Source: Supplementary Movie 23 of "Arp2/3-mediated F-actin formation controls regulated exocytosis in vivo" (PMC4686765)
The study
The authors film regulated secretion in Drosophila larval salivary glands, dissected and cultured ex vivo, and test what the actin cytoskeleton and its nucleators do in it. Secretory cells are filled with large granules (normally 3-8 µm in diameter) of mucin cargo, which fuse with the apical membrane facing the gland lumen.

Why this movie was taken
It is part of a set in which single genes are knocked down by in vivo RNAi. Here the target is Arp2, part of the Arp2/3 complex that nucleates branched actin (UAS-RNAi with dicer2, salivary gland driver c135-Gal4). White is Sgs3-GFP, a fluorescent cargo protein, seen in granules and in any cargo in the lumen; membranes and actin are not labelled. Single panel, full field of view; Supplementary Movie 22 is a crop of it. Confocal imaging of a third-instar gland; the printed clock (h:min:s) runs from 00:00:00 to 00:59:50, about 10 s per distinct frame. The caption gives a 5 µm scale bar, but none is visible in the first and last frames.

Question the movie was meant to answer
With Arp2 knocked down, what happens over time to the secretory granules and their cargo?

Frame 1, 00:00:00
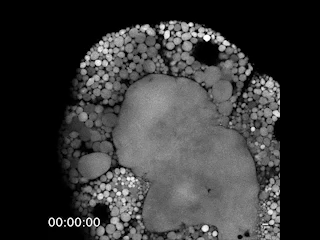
The secretory cells of this larval salivary gland surround a central lumen, their apical membranes facing inward, and each is packed with granules of mucin (glue) cargo carrying Sgs3-GFP. The large cargo-free discs in some cells are probably their polyploid nuclei. In normal glands, a granule fuses with the apical membrane, actin and myosin assemble on its membrane, and contraction squeezes the viscous cargo out while the granule collapses. Knocking down Arp2 asks whether branched actin is needed for that step.

Secretion has already begun: Sgs3-GFP fills a widely distended lumen, so at least some cargo has got out despite the knockdown. Basally, the cells still hold many compact, bright granules. Nearer the lumen, several cells contain much larger, dimmer compartments, including an ovoid one several granule diameters across whose brightness resembles that of the lumen. Dilution of cargo would fit granules that have fused, opened to the lumen and swelled instead of collapsing, perhaps also merging with one another. A single optical section cannot show whether they connect to the lumen, and granule-granule fusion before exocytosis could also make them large. With neither actin nor membrane labelled, the test is whether these compartments shrink, persist or grow.

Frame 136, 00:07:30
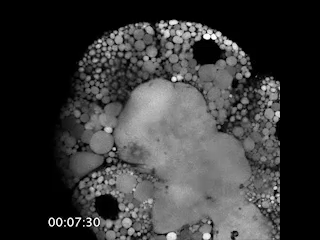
The Arp2-depleted cells are fusing granules and keeping the swollen products. In the cell below the ovoid compartment, a dim body appears among small bright granules within about a minute, reaches several granule diameters by 2:25, and then stays much the same size. A second joins it on its lumenal side by about 5:00. Both match the lumen in Sgs3-GFP brightness, and a thin dark boundary still separates them at 7:30. In the cell above, a compartment touching the lumen enlarges and rounds up, while the ovoid one persists and tapers toward the lumen.

Granules also merge with each other: at the lower edge of the lumen two touching granules lose the partition between them by 2:40, round up as one body by 3:45, and fade. In the upper cell, granules beside the lumen suddenly brighten at about 6:20 and 7:10. Sgs3-GFP is quenched in acidic mature granules (PMC9813115), so a flash probably marks the moment a granule opens and its interior is neutralized.

Fast swelling and long persistence fit fused granules that cannot squeeze out their cargo, but a pore that stays narrow or reseals would look alike. The nuclear profiles widen too, so focal drift may explain part of the growth and the narrower lumen.

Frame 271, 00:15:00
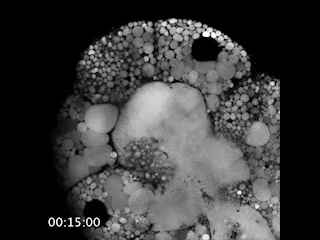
The Arp2-depleted cells now show how a swollen compartment forms. The second granule to brighten beside the lumen in the upper cell swells from 9:00 to nearly 10:00 to over one and a half times its width, while its Sgs3-GFP falls to the brightness of the lumen, as expected once it has opened and exchanged contents. After 12:00 it dims further, flattens and becomes hard to follow by 13:50, so it may have drained slowly or left the section.

Other compartments grow by merging. In the cell across the lumen, two dim bodies in contact at 9:40 become one large round compartment by 11:20, still there at 15:00. In the left-hand cell, a bright granule between compartments vanishes by 8:00 as the lobed body beside it rounds up. The lumen-facing member above enlarges to roughly 25 µm by 12:30, against 3-8 µm for a normal granule, and those below flatten together. In the lower cell, more compartments join the earlier pair, and the boundary between two of them becomes hard to see by 15:00.

Persistence supports failed clearance after fusion: swelling, probably from mucin hydration (PMC10038153), is not reversed. Many granules remain small, so not all are affected at once. The granules spreading across the lumen are probably a neighbouring cell's cytoplasm entering the optical section, by bulging or drift, rather than granules released intact.

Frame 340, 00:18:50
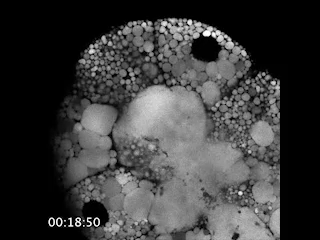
The Arp2-depleted cells still hold their swollen cargo compartments, but the upper cell shows that an individual compartment need not be permanent. In the lower cell, the compartment beside the lumen enlarges by about 16:50 and then persists, a thin dark boundary still separating it from the lumenal cargo. The left-hand cell's stack also remains, its members flattening against one another as though crowded, and the large round compartment across the lumen keeps its size.

In the upper cell, a smooth compartment near the lumen turns lumpy from 16:00 and gives way to small profiles by about 17:05. The broad compartment indenting the nucleus survives that, then narrows between about 17:05 and 17:45 as a brighter neighbour swells into its place, and the nucleus rounds up; a smaller remnant persists. Cargo may have drained or been redistributed by merging, but movement out of the section could look the same, so this is not clear evidence of squeezing.

The granule-filled patch within the lumen shrinks as smooth Sgs3-GFP signal replaces part of it. Its granules stay clustered, which favours cytoplasm crossing the focal plane over free granules dispersing.

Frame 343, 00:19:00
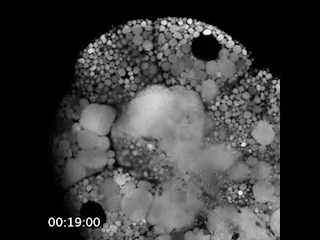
The Arp2-depleted cells retain their swollen compartments through a sudden movement of the gland. In a single 10 s step, cells on opposite sides of the lumen shift slightly outward and the lumenal Sgs3-GFP becomes streaked and uneven. The cargo and tissue probably moved while the image was being scanned, perhaps with a small change in focal plane. A brief tissue contraction or a shift in lumenal pressure could cause this, but so could drift of the cultured gland.

At the lumen's edge across from the left-hand stack, a compartment that had blended broadly with the lumenal cargo now has a clearer, rounder outline. Small granules appear beside it and another brightens nearby. Because these changes coincide, they fit a different slice through the same cell better than the compartment sealing off or being squeezed. The large round compartment above it and the left-hand stack stay about the same size, so the jolt brings no clear collapse.

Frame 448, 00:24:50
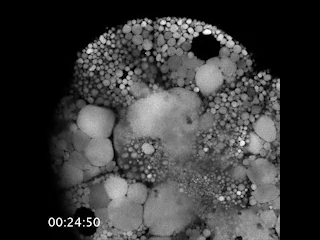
The Arp2-depleted cells are still forming large cargo compartments, with further signs that granules merge. In the lower cell, a lumpy bright body among small granules grows into a smooth, rounded compartment by 20:50 and then persists, while fewer small granules remain beside it. It stays brighter in Sgs3-GFP than its older neighbours, so its cargo is less diluted: granules may be fusing with one another, or with a granule already open to the lumen. In the cell across the lumen, a new compartment appears below the large round one at about 22:00 and becomes one of the brightest there by 24:50. The upper cell's lumen-facing compartment swells, brightens and rounds up after 20:50, beside a granule that suddenly brightens at the lumen's edge. One in the left-hand stack enlarges too. None of these visibly collapses, as expected if expulsion fails.

The cells do not return to where they were before 19:00, so that step was a lasting shift rather than a brief twitch. Fields of tiny granules appear in the central lumen within seconds of it and then spread, which makes a changed focal plane the likeliest source, with slow bulging possible later. They now partly separate off the lower bright region, which I had called lumenal cargo; its rounded outline could instead mark a giant compartment or a side pocket of the lumen.

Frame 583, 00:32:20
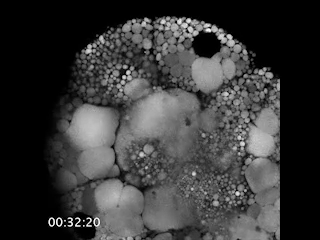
The swollen compartments in the Arp2-depleted cells keep enlarging slowly, and none visibly empties. The upper member of the left-hand stack widens by about a third, stays bright in Sgs3-GFP, and takes on angular sides. In the lower cell, two compartments expand until they flatten against each other along a thin, persistent interface, while their dim neighbour narrows. Compartments across the lumen enlarge too. The upper nucleus keeps nearly the same profile, so focal drift is a weaker explanation than before.

Growth without obvious dimming suggests that cargo is being added along with fluid, by further granule fusion or by backflow from the lumen; water entry alone should dilute Sgs3-GFP. The persistent interface shows that tight contact does not quickly lead to merging. The upper cell's compartment, however, becomes notched and heart-shaped by 32:20, perhaps because it has merged with a neighbour or is being pressed by one. Many small granules remain at the outer, basal side, so the defect still lies mainly in clearing fused compartments.

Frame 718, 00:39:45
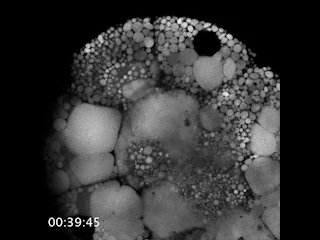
The Arp2-depleted cells keep their swollen compartments pressed together without merging the main pair. In the lower cell, the interface between the two loses contrast from about 35:00 as their Sgs3-GFP brightness becomes equal, but a faint boundary still runs from the outer cleft to the dark corner where a third compartment meets them, and is there at 39:45. The left-hand one of the pair, the brighter at first, dims toward its partner's level, so their contents may be changing separately, although depth and fading could contribute. Close contact for more than ten minutes has therefore not been enough to open a wide passage between them.

The upper member of the left-hand stack widens further without obvious dimming and presses its lower neighbour flatter. The small wedge beside that neighbour shrinks, perhaps absorbed or squeezed out of plane, so its loss is not evidence of secretion. At the lumen's far edge, a hazy dim compartment gains a clear round outline, by swelling or by entering focus.

No large compartment visibly collapses. If these are fused granules, their membranes probably still cannot contract enough to expel cargo, or their pores are too narrow to let it out. The central granule cluster stays together although its granules shift, supporting cytoplasm rather than freely released granules.

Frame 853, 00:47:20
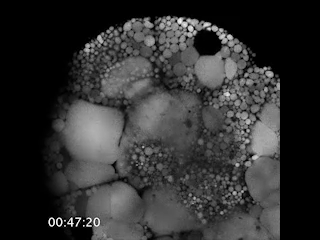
The Arp2-depleted cells are still adding and enlarging cargo compartments instead of clearing them. In the upper-left cell, a ring of bright granules surrounding dimmer cytoplasm gives way by 42:20 to a smooth, ovoid body that persists to 47:20. Small granules appear superimposed on it, so it probably swelled or moved into the optical section from just above or below.

The upper member of the left-hand stack expands again and flattens its lower neighbour. From about 45:00 the dark boundary on its lumen side becomes discontinuous near its lower end, perhaps where it opens into the adjacent cargo, though a tilted membrane would look similar. It does not collapse, so any opening has not led to visible squeezing.

In the lower cell, the outer cleft smooths out by about 43:35, but the interface stays and sharpens as the two sides diverge in Sgs3-GFP brightness: the compartment on the basal side keeps dimming while its lumenal partner stays bright. Unequal contents argue that the two are not freely connected.

Fusion continues among the small granules in the lumen's granule field: single granules brighten sharply at about 41:55 and 43:15, then fade within roughly a minute.

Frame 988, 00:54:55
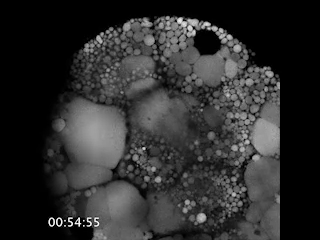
The Arp2-depleted cells still hold their largest cargo compartments nearly an hour into the recording. The upper member of the left-hand stack swells slightly, and its lumen-facing side becomes more convex. By about 53:00 a dark boundary again runs along the lower part of that side, where it had looked open. Since the compartment neither drained nor shrank, a tilted membrane or a shifting section explains the gap better than a wide opening to the lumen. In the lower cell, the two pressed compartments keep a distinct, now curved interface and unequal Sgs3-GFP brightness, which again argues against merging. The upper cell's formerly notched compartment dims by about a fifth without shrinking, more than the basal granules fade, while its small neighbour stays bright; its cargo may be diluting rather than being expelled.

Granule fields replace more of the smooth central cargo, separated by dark bands that are probably cell borders. The section seems increasingly to graze cells of the lumen wall, so the shrinking smooth profiles at the lower edge, and of the upper-left ovoid body, are not clear evidence of emptying. One granule at the lower edge enlarges slowly for about two minutes, then brightens sharply between 54:30 and 54:55. So abrupt a change fits the opening of a fusion pore, with release of acid quenching, better than drift into focus.

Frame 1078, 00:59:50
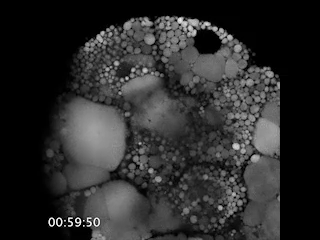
The Arp2-depleted cells are still fusing granules, and the fate of single granules is now clearer. The bright granule at the lower edge fades and widens from about 55:05, is dim by 56:00, and remains a faint disc at 58:15 instead of collapsing. Two others deeper in the granule field brighten at 55:40 and 56:30, then dim within about 40 s. Flash, swelling and dimming fit pore opening followed by dilution of cargo, although depth changes could contribute.

A granule abutting the outer side of the left-hand giant brightens for about 10 s near 56:35, then loses nearly half its Sgs3-GFP signal by 56:50 and stays as a faint disc. The giant is unchanged. Far from the lumen and touching the giant, this granule may have opened into it, as in compound exocytosis. In the upper cell, the bright compartment dims between 55:25 and 56:05 to match its formerly notched neighbour, as if their contents had equilibrated, yet the boundary between them remains; exchange with another compartment is also possible. The upper-left ovoid body gives way to dark cytoplasm ringed by granules, probably because the section is still moving.

After an hour, the giants remain uncollapsed: cargo granules apparently still fuse, but Arp2-depleted cells fail to clear them efficiently, consistent with defective actin-driven squeezing, pores that do not open widely, or both.

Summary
Larval salivary gland cells store mucin cargo, including Sgs3-GFP, in granules that fuse with the apical membrane. Normally, actin and myosin then squeeze the viscous cargo into the lumen as each granule collapses. At 00:00:00 the Arp2-depleted gland already has a distended, cargo-filled lumen, so some secretion had occurred, and a few compartments are oversized. Granules merge from the start (lower edge, 2:40), and others flash beside the lumen, swell and dim (upper cell, 6:20-12:30), the expected signature of a granule opening. Dim compartments persist and more accumulate by 18:50; one across the lumen forms from two bodies by 11:20. After a sudden lasting shift of the gland at 19:00, granule fields enter the section, so lumen volume cannot be judged. From about 20:00 new compartments are brighter than their older neighbours, suggesting further granule-granule fusion. The left-hand cell's upper compartment roughly doubles in width between 18:50 and 59:50, flattening the one below. Pressed compartments in the lower cell keep their interface throughout, so contact alone does not ensure merging. Flashes continue to the end, and many small granules remain, especially basally.

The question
With Arp2 knocked down, granules still appear to fuse and swell, but many of their compartments persist, enlarge or coalesce, and cargo stays within the cells. Compare 00:00:00 with 18:50, 24:50, 47:20 and 59:50. No giant was seen clearly collapsing; smaller compartments lost in the upper cell (by 13:50 and 17:05) may have drained, merged or left the section. In the same study's wild-type movie, a granule flashes, swells, gains actin within about a minute and shrinks away within about three. The movie answers the question partly: retention and enlargement are clear, but the mechanism is not. Without membrane or actin labels, it cannot show which compartments opened to the lumen or that squeezing failed. It includes no control gland, and some cargo evidently reached the lumen. Failed actin-driven expulsion fits well, but so does failure of the pore: in other work, losing Arp2/3 activity left pores narrow, unstable or prone to reseal (PMC10501449).

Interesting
1. Touching compartments keep unequal Sgs3-GFP brightness (lower cell, 44:00-59:50), and the initially brighter one becomes the dimmer. They may be isolated from each other and from the lumen, perhaps by resealed pores, although slow mucin mixing could also explain it. Moderate confidence. Test: add dextran to the lumen, then photobleach one compartment and watch for recovery.

2. The left-hand giant grows without obvious dimming, so cargo probably enters with fluid, through granule fusion or lumenal backflow. At 56:35 a granule touching its outer side flashes and loses nearly half its signal, as if opening into it. Moderate confidence in growth, low in its source; depth changes could contribute. Test: volumetric imaging with a membrane marker, and photoconverting lumenal cargo to see whether it enters the giant.

3. Flashes report granule opening, because Sgs3-GFP is quenched in acidic granules (PMC9813115), but brightness then mixes pH with cargo amount, so a dim compartment is not necessarily a diluted one. High confidence that flashes occur, moderate in their meaning. Test: pair a pH-insensitive cargo tag with Sgs3-GFP and ask whether flash time predicts swelling or collapse.

